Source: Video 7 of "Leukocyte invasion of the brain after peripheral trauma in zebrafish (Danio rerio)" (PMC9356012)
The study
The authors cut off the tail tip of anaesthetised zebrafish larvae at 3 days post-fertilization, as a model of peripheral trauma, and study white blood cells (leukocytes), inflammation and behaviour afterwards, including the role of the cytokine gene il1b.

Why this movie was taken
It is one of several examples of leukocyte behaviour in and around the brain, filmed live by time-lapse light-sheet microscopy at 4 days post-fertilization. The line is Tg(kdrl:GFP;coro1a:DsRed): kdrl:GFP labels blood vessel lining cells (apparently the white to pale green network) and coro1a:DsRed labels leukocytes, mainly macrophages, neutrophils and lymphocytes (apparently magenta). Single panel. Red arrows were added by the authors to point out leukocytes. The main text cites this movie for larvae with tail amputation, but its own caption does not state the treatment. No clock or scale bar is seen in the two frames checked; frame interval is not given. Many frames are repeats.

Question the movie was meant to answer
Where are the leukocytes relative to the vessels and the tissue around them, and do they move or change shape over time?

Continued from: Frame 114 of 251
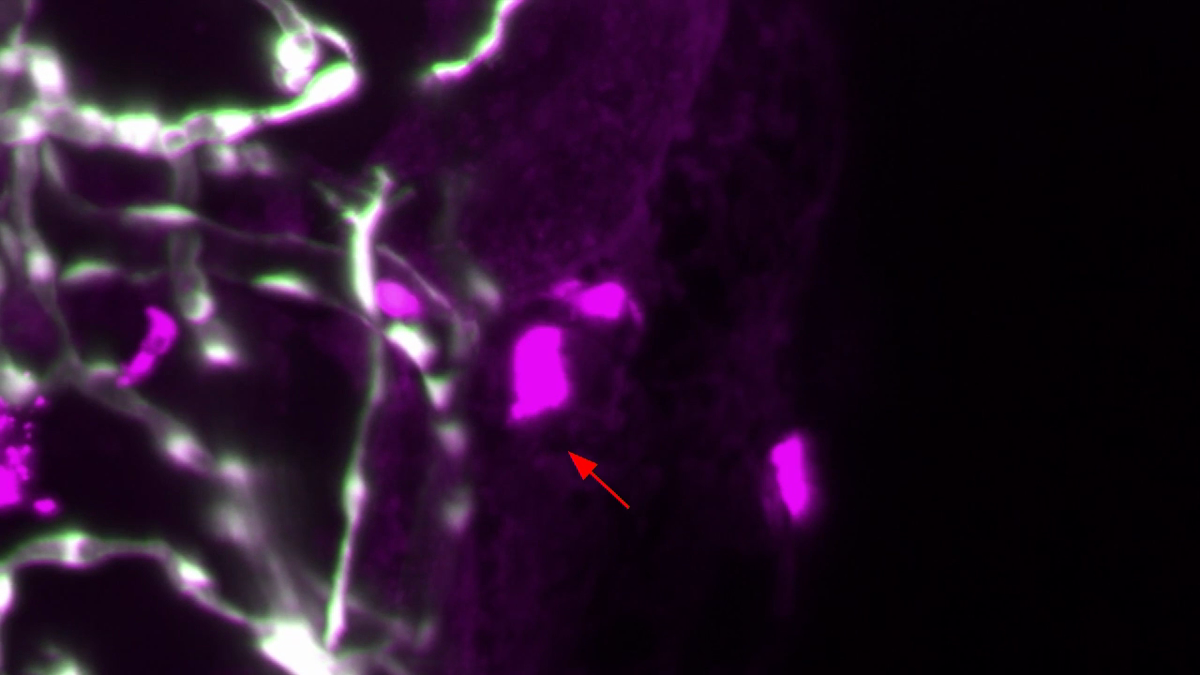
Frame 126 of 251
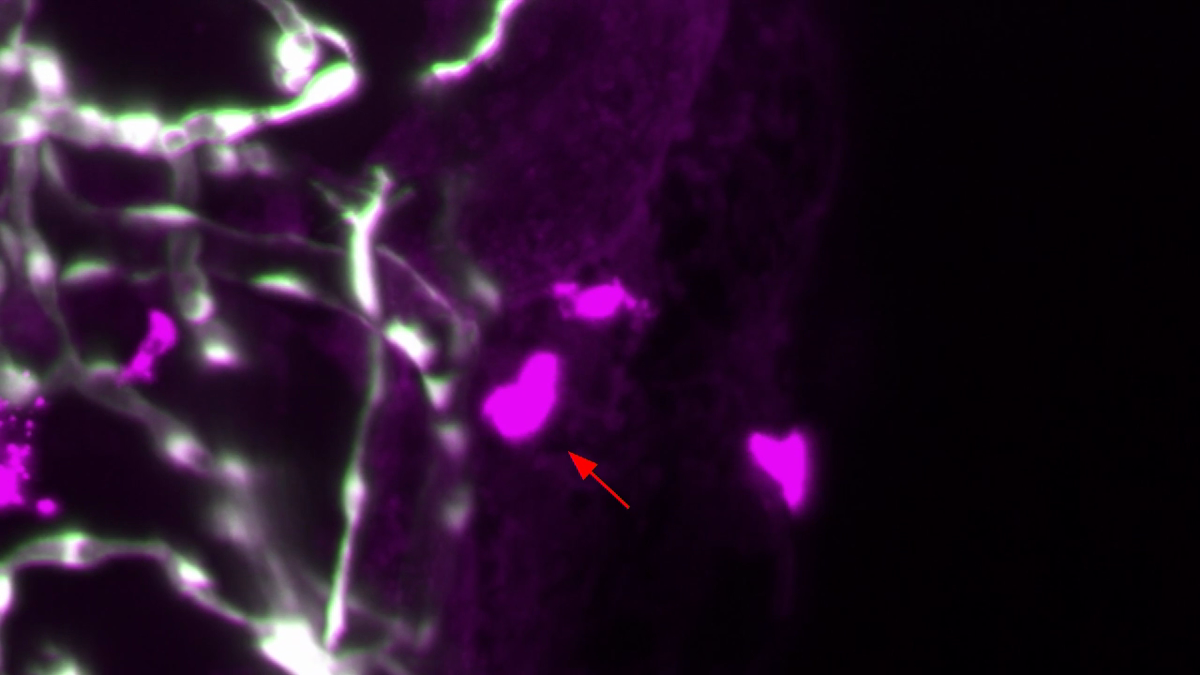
The arrowed leukocyte resumes its approach to the vessels in one step, after which a single time point is apparently held. It replaces its pointed foot with a broad, rounded vessel-side lobe and draws its rear away from the branched neighbour, widening the gap. Its vessel-side edge now advances, which weakens my idea that the vessel border was resisting it. Dark space still separates it from labelled endothelium, so it remains apparently extravascular.

The branched cell stays anchored but regrows a short, beaded outer arbor and forms a tiny dark-centred ring on its vessel side, possibly a macropinocytic or phagocytic cup, or just a looped process.

The smooth oval leukocyte beside the spiked vessel segment disappears within that same step. Such a brief stay would suit a cell carried by blood, although leaving the imaged depth is equally possible.

The outer-margin leukocyte broadens from a rod into a two-lobed wedge, pushing one lobe toward the vessels while its narrow end barely moves, so it is actively reshaping with little net travel.

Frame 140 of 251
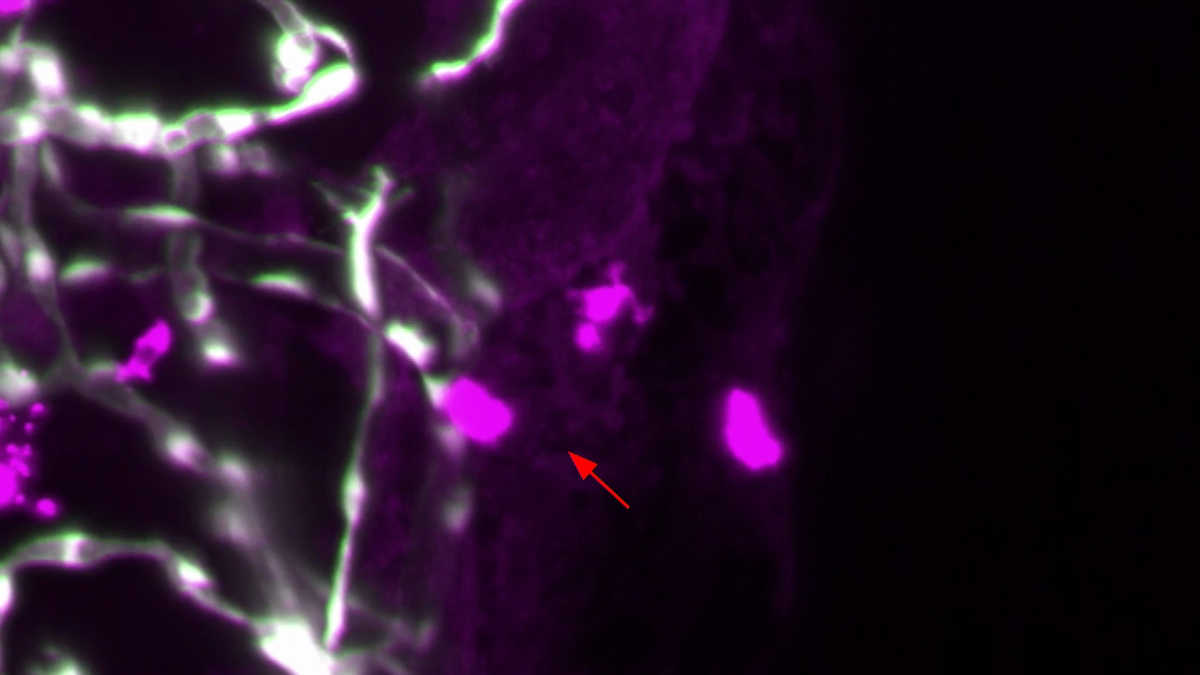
The arrowed leukocyte reaches the vessel border in two crawling steps, separated by a held time point. It first stretches into a blunt rod, its front advancing while its rear barely moves; then the rear is pulled in sharply, leaving a compact oval against the labelled endothelium. Protrusion followed by rear retraction fits the actin-then-myosin cycle I suggested. The dark gap has closed, so it may be touching the outer vessel wall, but overlap in depth is possible and nothing shows entry.

The branched cell stays anchored. Its vessel-side ring vanishes in one step, so it was more likely a passing fold or cup than a lasting compartment. Its body thickens toward the crawling cell's former position, then a bead appears there on a narrow neck, probably a swollen process tip.

The outer-margin leukocyte rounds from a wedge into an oval and shifts inward and along the margin, so it is now migrating as well as reshaping. The leukocyte between the vessels, its paler spot now at the waist, edges farther toward the oblique vessel that its tip overlaps. A large leukocyte also enters at the edge of the field beyond the upper vessel.

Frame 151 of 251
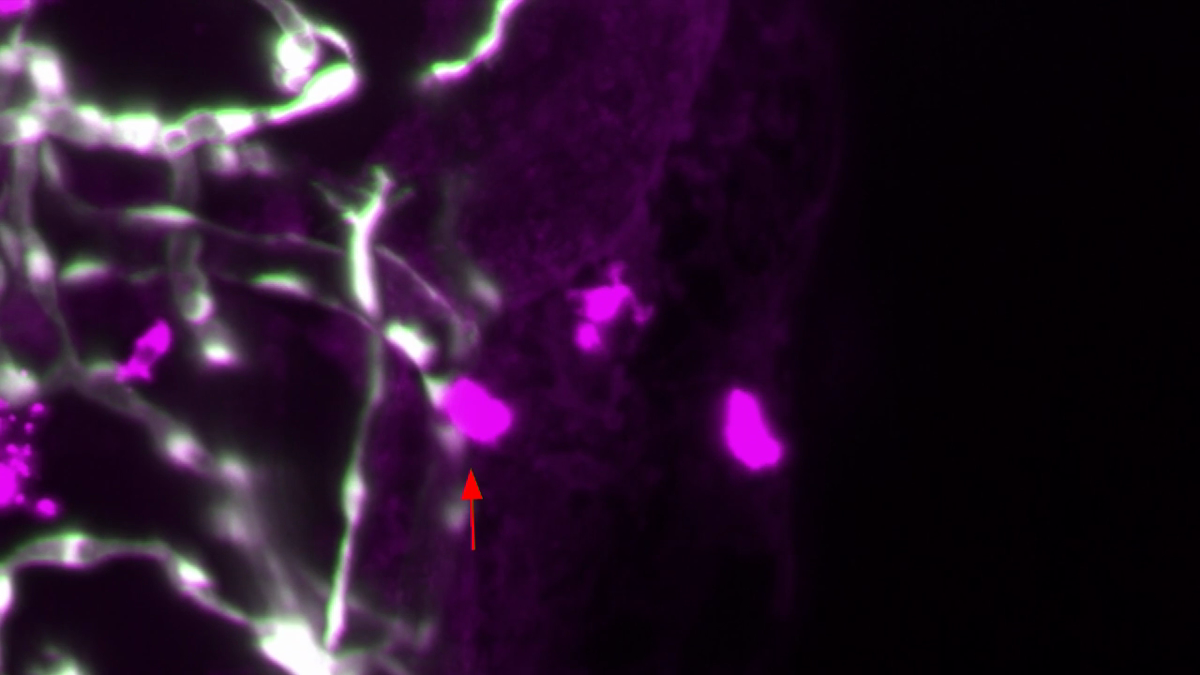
The leukocytes make no visible progress over this interval. The crawling cell keeps its compact oval against the vessel border, and the branched cell, the outer-margin cell and the fine granules in the cluster are all unchanged. This again most likely shows one time point held on screen, so it cannot tell us whether the crawling cell has arrested or adhered there. The authors re-aim their arrow at this cell, marking its arrival beside the vessel as the feature of interest.

The held view helps with its position. kdrl:GFP-positive endothelium continues above and below the cell along its vessel-side edge, while most of the cell body bulges into the outer tissue and is wider than the neighbouring thin vessel segments. That favours a perivascular cell pressed against or overlapping the outer wall over one inside the lumen. No gap or distortion in the endothelium suggests that it is crossing, although its bright DsRed could hide a thin protrusion.

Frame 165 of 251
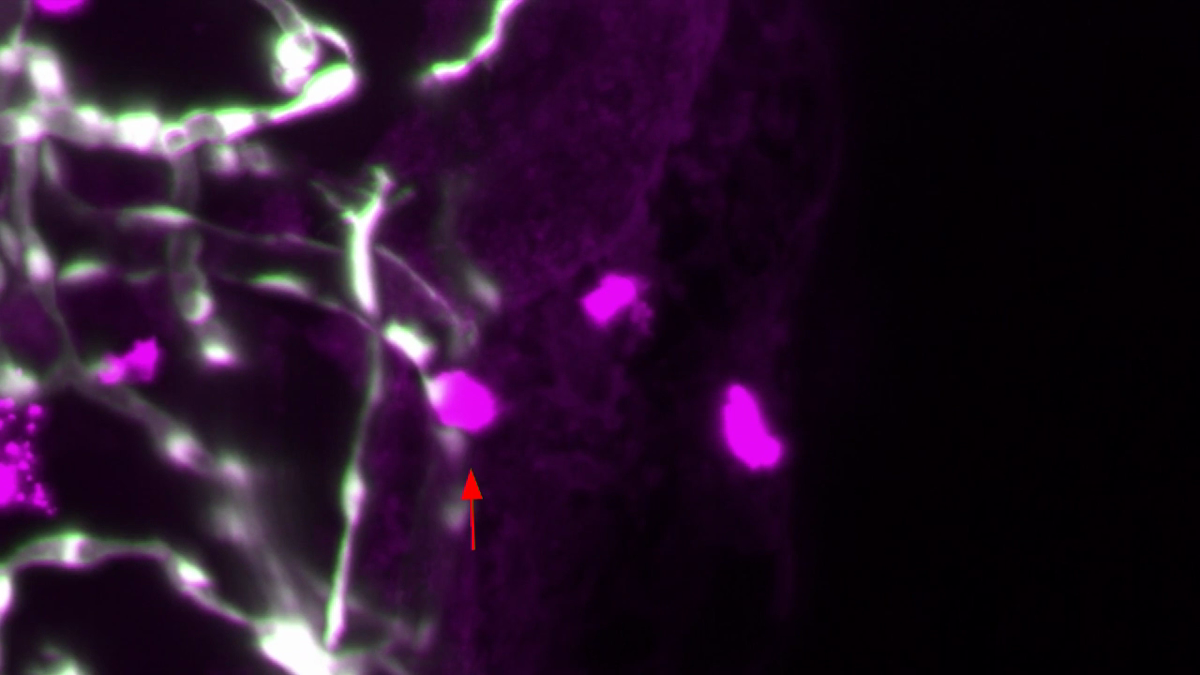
The arrowed leukocyte stays at the vessel border and settles more closely against it. In the first of two steps it shortens into a rounder body as its outer edge draws in and its vessel-side edge overlaps the kdrl:GFP-positive segment; it barely changes in the second. Slowing and rounding after steady travel would fit adhesion to the outer wall, or a pause before turning, but two time points cannot separate these. The endothelium shows no gap, and the overlap could be in depth, so entry remains unsupported.

The branched cell pulls in its vessel-side bead, first as a short knobbly process, then completely, leaving a compact body with a faint outer arbor. This supports the bead being a process tip, not a fragment.

The leukocyte between the vessels draws its ragged body down to the oblique vessel, and its front spreads over an endothelial swelling there, so its long probing has become real travel. Contact with the wall is likely but not proven. The granular cluster's granules rearrange, favouring a living, vesicle-filled phagocyte over inert debris. The outer-margin leukocyte hardly moves, while the large leukocyte beyond the upper vessel slips past a thin upright vessel at the edge of the field.

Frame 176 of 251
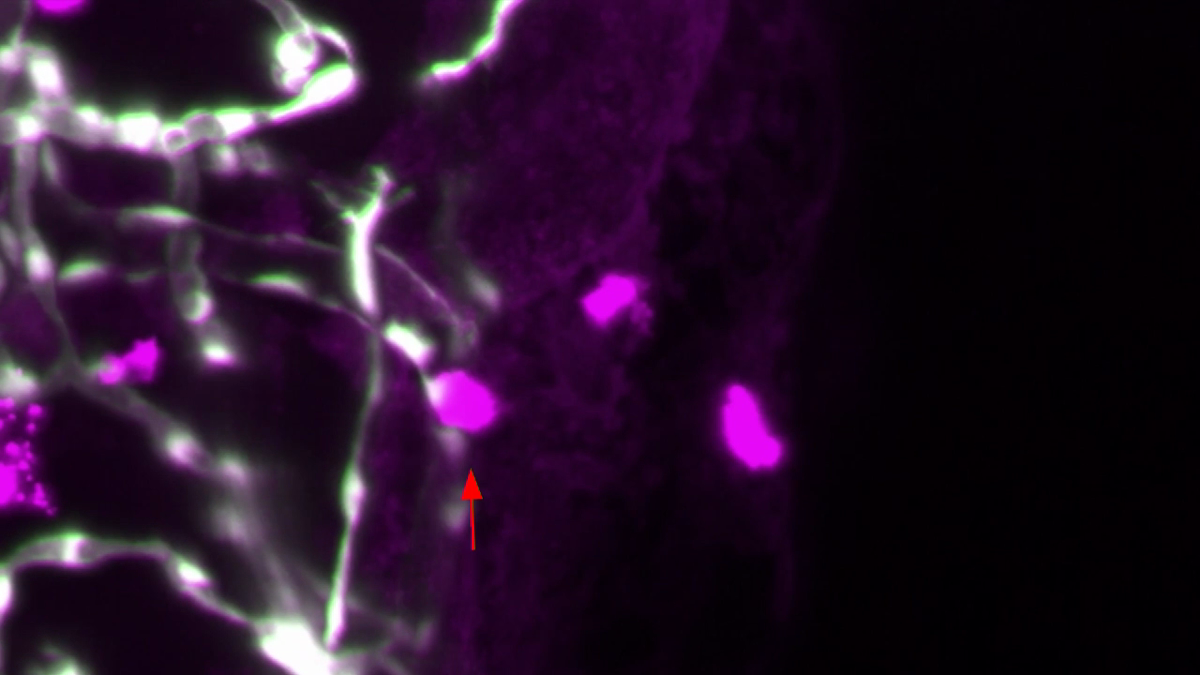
The leukocytes make no visible progress over this interval. The arrowed cell keeps its rounded body against the vessel border, and the branched cell, the ragged cell and the cluster's granules all hold their outlines. This is again most likely one time point held on screen, so it adds nothing to the case that the arrowed cell has slowed or adhered there.

The held view does show how the cell meets the vessel. kdrl:GFP and coro1a:DsRed signals blend only in a small patch at its upper vessel-side edge, where a thin endothelial strand runs down from a bright swelling, probably an endothelial cell body. Most of the leukocyte still bulges into the outer tissue. That pattern fits a perivascular cell touching the outer wall on one side, better than one enclosed in a lumen, although overlap in depth could produce the same blend. No part of the cell is seen beyond the endothelium, so crossing remains unsupported.

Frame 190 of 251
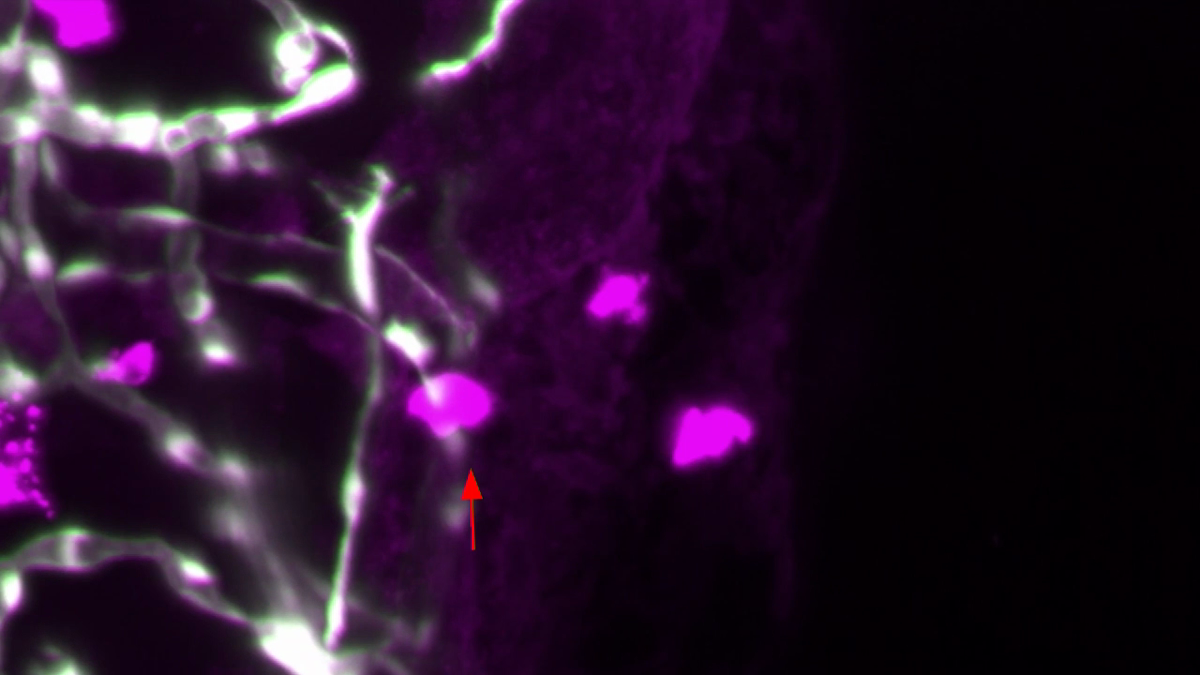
The arrowed leukocyte resumes moving and now straddles the vessel border, in two steps separated by a held time point. Its vessel-side edge pushes past the thin kdrl:GFP strand while its outer edge moves little, so it spreads, and a short lobe forms beside the dimmer vessel segment below. DsRed now lies on both sides of the strand, so my earlier point that no part reached beyond the endothelium no longer holds. The strand stays continuous and undistorted up to the cell, which favours crawling over or partly wrapping the outer wall; crossing the wall remains possible but unproven. Long-lasting arrest there is less likely.

The outer-margin leukocyte tilts, then broadens into a lobed wedge with a hooked rear as its whole body shifts toward the vessels, consistent with amoeboid migration.

The branched cell stays anchored and its outer processes become more distinct. The leukocyte between the vessels stops travelling and holds its place against the oblique vessel, its front still over the endothelial swelling and its paler spot clear again. The large leukocyte beyond the upper vessel advances fully into view.

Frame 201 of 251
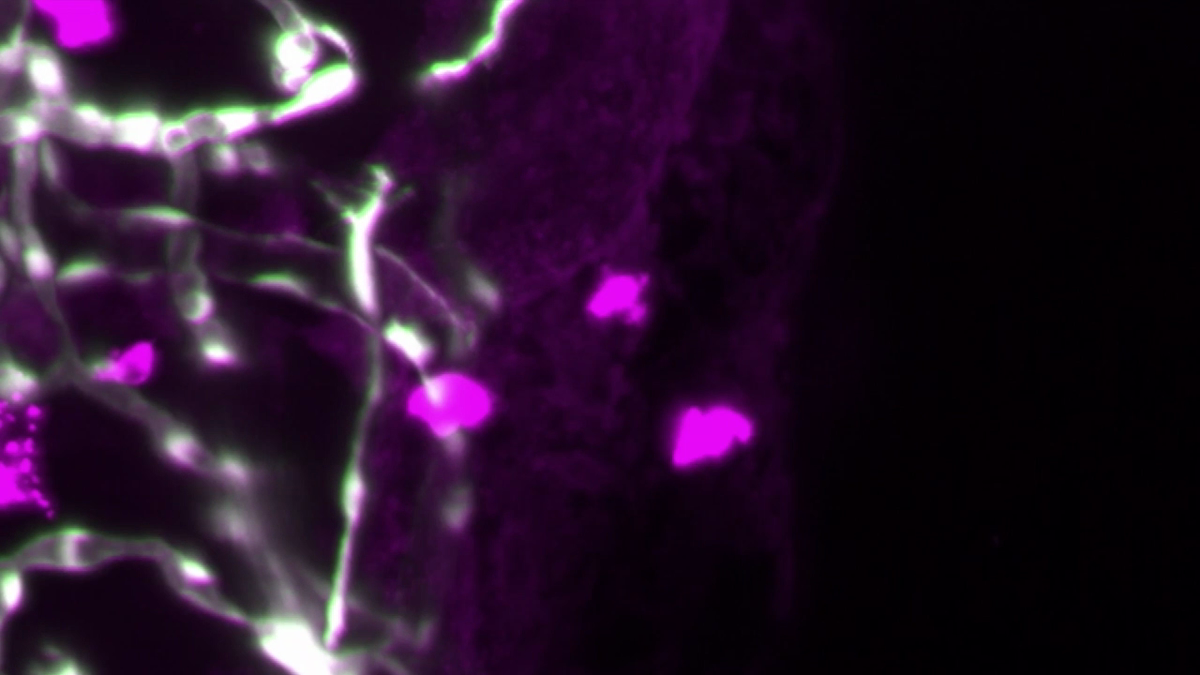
The leukocytes make no visible progress over this interval. The arrowed cell still straddles the vessel border, and the branched cell, the outer-margin wedge with its hooked rear and the cluster's granules all keep their exact outlines. This is again most likely one time point held on screen, so it does not show that the arrowed cell has paused or adhered. The authors' arrow disappears although the cell has not moved.

The held view does help place the cell on the vessel. The thin kdrl:GFP strand enters its upper edge and widens within the DsRed signal into the same endothelial swelling that stood there before the cell arrived, with its brightness almost unchanged. The dim stretch below, and the dimmer segment that emerges under the short lobe, were there before too, so the leukocyte has not visibly broken or displaced the vessel. The cell bulges well beyond the strand on both sides, favouring a perivascular cell draped over the wall rather than one inside so narrow a lumen. Overlap in depth remains possible, and crossing is still not shown.

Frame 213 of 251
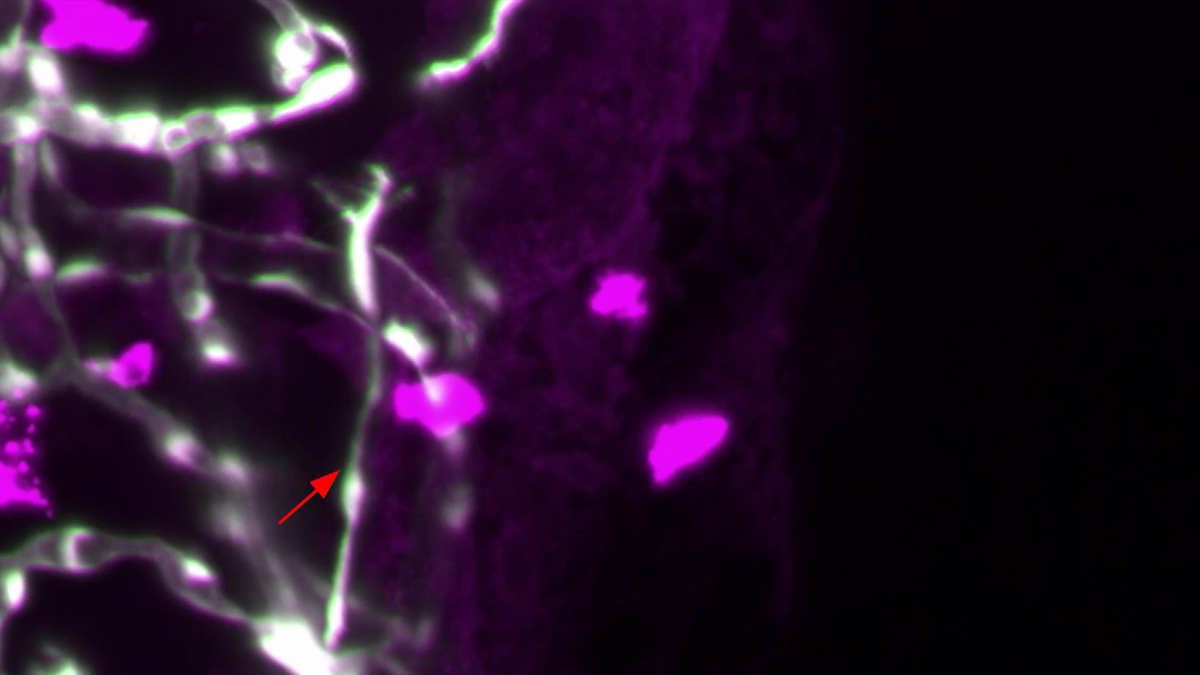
The formerly arrowed leukocyte keeps crawling across the thin vessel strand in a single step, after which one time point is apparently held. A blunt lobe pushes from its vessel-side edge toward the next, straighter vessel, and its outer edge follows less far. The kdrl:GFP strand keeps its position and shape while the cell slides across it. A cell confined in that narrow lumen should move along it, so this supports crawling over or under the vessel; crossing the wall is still not shown. A dark gap remains before the straight vessel, where the authors' returning arrow now points, probably to mark the approaching cell.

The outer-margin leukocyte travels farther toward the vessels in that same step, losing its hooked rear and becoming a smooth wedge with a ragged leading edge, as expected of rear retraction during amoeboid migration.

The branched cell stays anchored but compacts, its outer processes shortening to a ruffled edge. The large leukocyte beyond the upper vessel extends roughly parallel to that vessel.

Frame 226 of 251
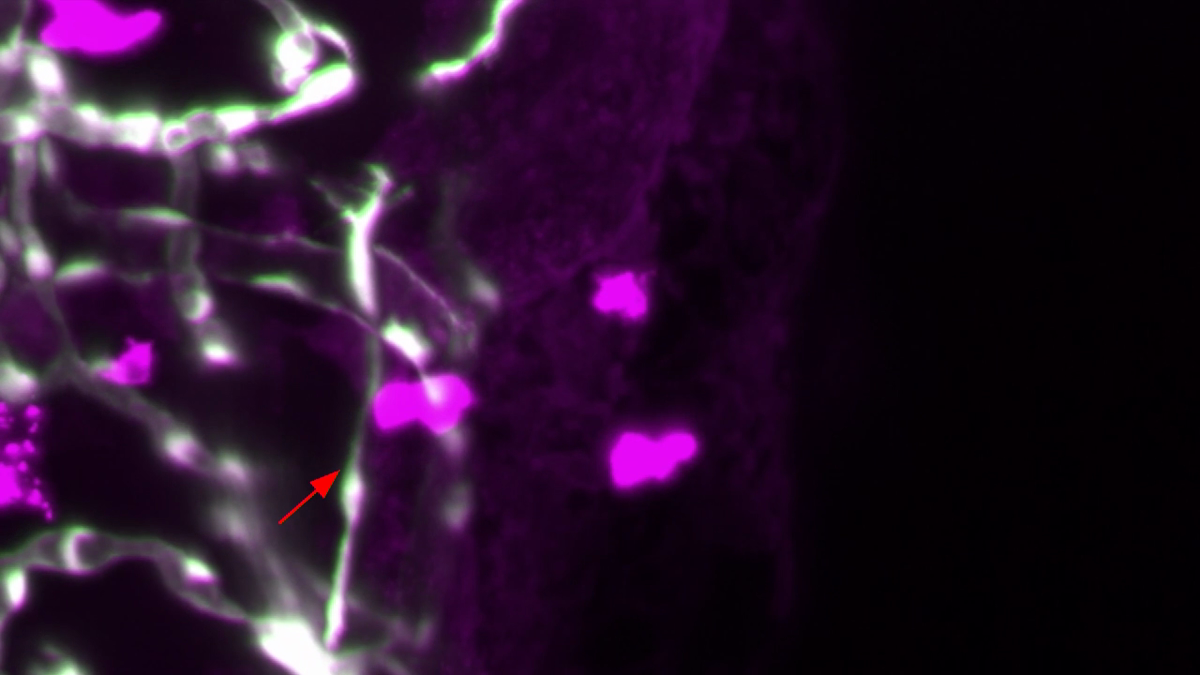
The formerly arrowed leukocyte reaches the straight vessel in one step, after which a single time point is apparently held. Its broad lobe closes the dark gap and now abuts that vessel's near edge, while its outer edge draws in less and a shallow waist forms between the two halves. A waist can mark a cell squeezing through a tight space, but it lies just ahead of the thin strand and could simply be the base of a new protrusion. Both vessels keep their course, favouring a leukocyte bridging them from outside; overlap in depth remains possible, and entry is not shown.

The outer-margin leukocyte again moves toward the vessels in that step, with a broad front and a knobbed, narrower rear, as in amoeboid crawling. Two cells now travel this way, so a shared cue or tissue path is possible, though chance could explain so few.

The branched cell stays anchored and regrows short outer spikes. The large leukocyte beyond the upper vessel elongates further and curls its leading tip away from that vessel.

